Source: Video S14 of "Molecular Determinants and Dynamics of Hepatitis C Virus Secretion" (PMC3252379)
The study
The authors combine an RNAi screen of membrane-trafficking genes with live imaging of the hepatitis C virus (HCV) core protein in human hepatoma Huh-7.5 cells, to study how the virus leaves the cell. Core carries a small tetracysteine tag (TC-core) that binds the dye ReAsH.

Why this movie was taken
Rab11a, a small GTPase of the recycling endosome, was one of the genes examined. Other movies used cells electroporated with viral RNA; this one uses cells infected with TC-core virus, transfected with GFP-Rab11a 24 h after infection, and stained with ReAsH and imaged live at 72 h. Red is ReAsH-labelled TC-core; green is GFP-Rab11a. It is a single two-colour view, a very small crop (21 x 49 pixels, 14 frames), from a spinning disk confocal with a 100x objective. Red and green exposures (200 ms each) alternated, with images taken every 2 s; whether every time point is kept in this file is not stated. No clock or scale bar is visible, and the crop size in µm is not given.

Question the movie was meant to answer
How do TC-core puncta and GFP-Rab11a move relative to each other in an infected cell?

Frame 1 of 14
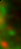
This small patch of cytoplasm belongs to a hepatoma cell about three days into HCV infection, when core is being made and new virus can be assembled and released. Core coats the RNA genome; in other work it caps large, immotile lipid droplets beside the ER, and also forms droplet-free puncta that move along microtubules [PMC3197604]. A TC-core punctum could therefore be a droplet-bound deposit or a smaller, mobile carrier of virus, and ReAsH alone cannot tell them apart. Rab11a, when GTP-bound, recruits effectors and motors, including myosin V and, through adaptors, microtubule motors, that carry recycling endosomes toward the plasma membrane. The movie asks whether core travels with these membranes.

At the start, core and Rab11a are mostly on separate structures, but two Rab11a compartments each have a faint core neighbour. A compact Rab11a-positive endosome sits directly against one faint core punctum, and a larger Rab11a compartment has another just behind it, about one endosome width away. The centres are offset, so they are neighbours, possibly touching, but near the resolution limit one frame cannot show attachment. The strongest TC-core punctum has no matching Rab11a spot, while one region at the crop's edge holds both signals. Shared movement would be the stronger evidence of a common carrier.

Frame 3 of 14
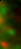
Neither core nor Rab11a makes a directed run over these frames. The faint TC-core punctum and its neighbouring Rab11a endosome stay paired, each shifting by only a small fraction of the endosome's width, and their slight approach is too small to count as docking or merging. The larger Rab11a compartment and the core punctum behind it also just jitter in place. That is more like confined motion than motor-driven travel, in which, in other cells, microtubule-borne vesicles often cover about a micrometre in a second or two. The endosomes are probably in a pause, perhaps held by actin and myosin V or crowded by ER, and the core puncta may be tethered to them or simply parked beside them.

Because both pairs are nearly still, the brief delay between the two exposures cannot explain their offsets. Core lies to the same side of Rab11a in both pairs, so channel misalignment has to be considered, although the edge region where the two signals coincide argues against a large one; adjacent structures remain the better reading. The strongest core punctum also stays put without gaining Rab11a, as a droplet-bound deposit or a stalled carrier would. Staying close while still does not yet show attachment.

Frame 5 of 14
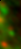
The core punctum and its Rab11a endosome are still paired and still not travelling, but the pair is slightly looser than a fixed unit. Core moves sideways by a fraction of the endosome's width while the endosome moves a similar distance away from it, so the line joining them rotates though their spacing hardly changes. The strongest core punctum stays put, so stage drift is an unlikely cause. Two bodies on a short, flexible link, or two neighbours jostled by the same cytoplasm, could both do this, and steps this small are near the localisation error.

The faint core punctum nearly disappears midway and then returns. The core background rises across the whole patch in that one frame, so the punctum is at least partly lost in haze, and unloading and reloading of core is not needed to explain it. The larger Rab11a compartment shifts slightly while its faint core neighbour stays just behind it. Nothing yet shows motor-driven transport of core with Rab11a.

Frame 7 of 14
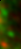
The larger Rab11a compartment begins to move, and its core neighbour follows. The compartment stretches into an elongated shape and then becomes compact again slightly further along, toward the paired endosome. The faint core punctum behind it shifts by about the same small distance in the same direction in the last step, so the gap between them is kept. That is the first hint that the two are coupled, although one step of less than half an endosome width is weak evidence. Recycling endosomes are tubular and pliable in other cells, so a motor or actin could be pulling one end before the rest follows. With the stretch in only one frame, two vesicles briefly overlapping, or motion during the exposure, remain possible.

The paired endosome and its core punctum make a still smaller shift together and keep their spacing while the strongest core punctum barely moves. That is compatible with a loose link, but also with shared cytoplasmic jostling. This core punctum fades again as Rab11a stays bright, so loss of focus for the whole pair is unlikely; weak ReAsH signal or core moving in depth fits better, and core release is not shown.

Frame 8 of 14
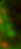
Core and Rab11a membrane now move forward together, abruptly. The core punctum that had sat behind the larger compartment jumps about one endosome width and lands where the compartment had been, while its old position empties. The compartment itself loses its compact, bright form: weaker Rab11a signal appears about as far ahead of the core as before, and a second Rab11a patch appears farther on, between it and the paired endosome. Core staying behind Rab11a, with the gap roughly kept, favours one carrier or two linked bodies pulled by a motor. The compartment may also have extended a tubule or shed a vesicle toward the endosome, as recycling endosomes do in other cells. With no intermediate position captured, a separate vesicle rising into focus, or arriving from the Rab11a-rich region beside it, could account for the farther patch.

The core punctum now looks mixed because it lies over residual Rab11a signal, so the overlap alone does not show that core entered the membrane. The paired endosome hardly moves and its core partner remains barely detectable, so the new patch has not visibly fused with it or carried core away. The strongest core punctum stays nearly still, arguing against a whole-field shift.

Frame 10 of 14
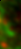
Core is now on a directed run. The punctum that left its place behind the larger compartment takes two more steps the same way, about half and then one and a half endosome widths, toward the paired endosome. Repeated long steps in one direction, while the strongest core punctum stays put, suggest a motor, probably on a microtubule, as for motile core puncta in other work [PMC3197604]. The uneven step lengths suggest pauses or changes of speed, though a different punctum coming into focus cannot be excluded for any single step.

Rab11a membrane lies ahead of the core and shifts the same way, ending as a curved extension continuous with the paired endosome. That could be fusion, a tubule or unresolved overlap. Core first falls farther behind this membrane and then closes most of the gap, and the gap is larger than the brief exposure delay should produce. This suits core on a trailing part of a stretching carrier, or a separate cargo following the same track. The paired endosome's own core partner is visible again beside it, arguing against earlier core release.

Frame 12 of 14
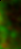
The core that began its run keeps going, close behind and partly overlapping Rab11a membrane. It advances another one and a half endosome widths, onto the edge of the Rab11a-positive extension, whose brightest part stays just ahead of it by about the same gap as at rest. It then probably advances nearly two more, as weak mixed signal in a Rab11a strand reaching toward the strongest core punctum. Long steps along much the same route, with core trailing Rab11a, strengthen the case for a microtubule motor and a shared carrier, although the last step is faint and core could still be passing along a crowded track.

The paired endosome separates from the extension and is round again, so the apparent continuity was brief contact or overlap rather than lasting fusion. It also drifts away from its faint core partner, which hardly follows, weakening the idea of a tight tether.

The strongest core punctum stays in place but dims, and by the last of these frames it and the paired endosome both look fainter and broader. A focus shift, on top of ReAsH bleaching, explains this more simply than release of virus.

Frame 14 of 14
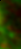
The moving core can no longer be followed as it nears the strongest core punctum. The Rab11a strand shortens to a spot just short of that punctum, and Rab11a at the punctum's flank rises for one frame and then falls back. The punctum's own core signal brightens only slightly, within its usual frame-to-frame flicker, before dimming again, so delivery of core is not shown. The carrier may have passed the punctum and left the crop or focal plane, since lasting fusion would be expected to keep the added Rab11a.

The paired endosome drifts back about half of its own width while its core partner barely moves, so they remain neighbours without a shown tether.

Overall, the strongest, edge and endosome-paired core puncta stay put. One faint punctum waited behind a Rab11a compartment, then left as that membrane moved and followed it along the same route, which supports, without proving, transport on a Rab11a-positive carrier. Neither virus release nor a requirement for Rab11a is shown.

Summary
HCV core packages the viral RNA into particles that leave through the secretory pathway, while active Rab11a recruits motors to recycling endosomes. If every 2 s time point was kept, the movie lasts about 26 s.

From frames 1 to 6 (0–10 s), core and Rab11a were on largely separate, nearly stationary structures, but two Rab11a compartments each had a faint core punctum beside them. The paired endosome and its core stayed neighbours throughout. The larger compartment and the core behind it edged forward together at frame 7 (about 12 s). At frame 8 (about 14 s) the compartment lost its compact form, Rab11a membrane appeared farther ahead, and the core punctum jumped into the vacated place. It then followed the membrane in uneven steps, about five endosome widths in all by frame 11 (20 s), and probably nearly two more by frame 12, past the paired endosome toward the strongest core punctum. This probably reflects a microtubule motor. By frame 14 (about 26 s) the carrier could no longer be followed, and the strongest punctum, still in place, was dimmer. Neither lasting fusion nor virus release was shown.

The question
The movie answers partly. Most core puncta did not move with Rab11a: the strongest stayed put without a stable Rab11a partner, and the endosome's core neighbour hardly moved even when the endosome shifted (frames 12–14). One core punctum did: it sat behind a Rab11a compartment at rest, set off when that membrane moved (frames 7–8), and trailed it along the same route (frames 8–12), with a gap that widened at frame 9 and then closed again. That supports transport on, or linked to, a Rab11a-positive carrier. The last step is faint, spots could be confused between frames, a channel offset could distort the gap, and separate cargoes could share a track. One run in a tiny crop cannot show how common this is, whether core was in virus particles, or whether Rab11a is needed. Other work is divided on need: Rab11a silencing is reported to hold core at the Golgi [PMC10747773], whereas dominant-negative Rab11 had little effect on release of another HCV strain [PMC4984645].

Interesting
1. Core left its resting place just as its Rab11a neighbour moved (frames 7–8). They may be parts of one carrier or two linked bodies. Confidence is moderate for coupled movement, low for a single carrier, because the Rab11a membrane changed form between frames. Faster, simultaneous two-colour imaging in three dimensions with channel calibration, with and without nocodazole, would test for a continuous, microtubule-dependent carrier.

2. The moving Rab11a membrane seemed to join the paired endosome at frame 10, but the endosome was round again by frame 12. This could be transient contact, such as kiss-and-run, or simple overlap. Confidence in true contact is low. Super-resolution imaging or photoactivatable Rab11a, to see whether membrane label transfers, would separate these.

3. Rab11a rose for one frame at the flank of the strongest core punctum as the carrier arrived (frame 13), with no core increase beyond the usual flicker. The carrier may have passed by or touched it briefly. Confidence in any exchange of core is very low. Photobleaching the punctum before arrival, with a lipid droplet marker and bleaching controls, would test whether core is delivered and what the punctum is.

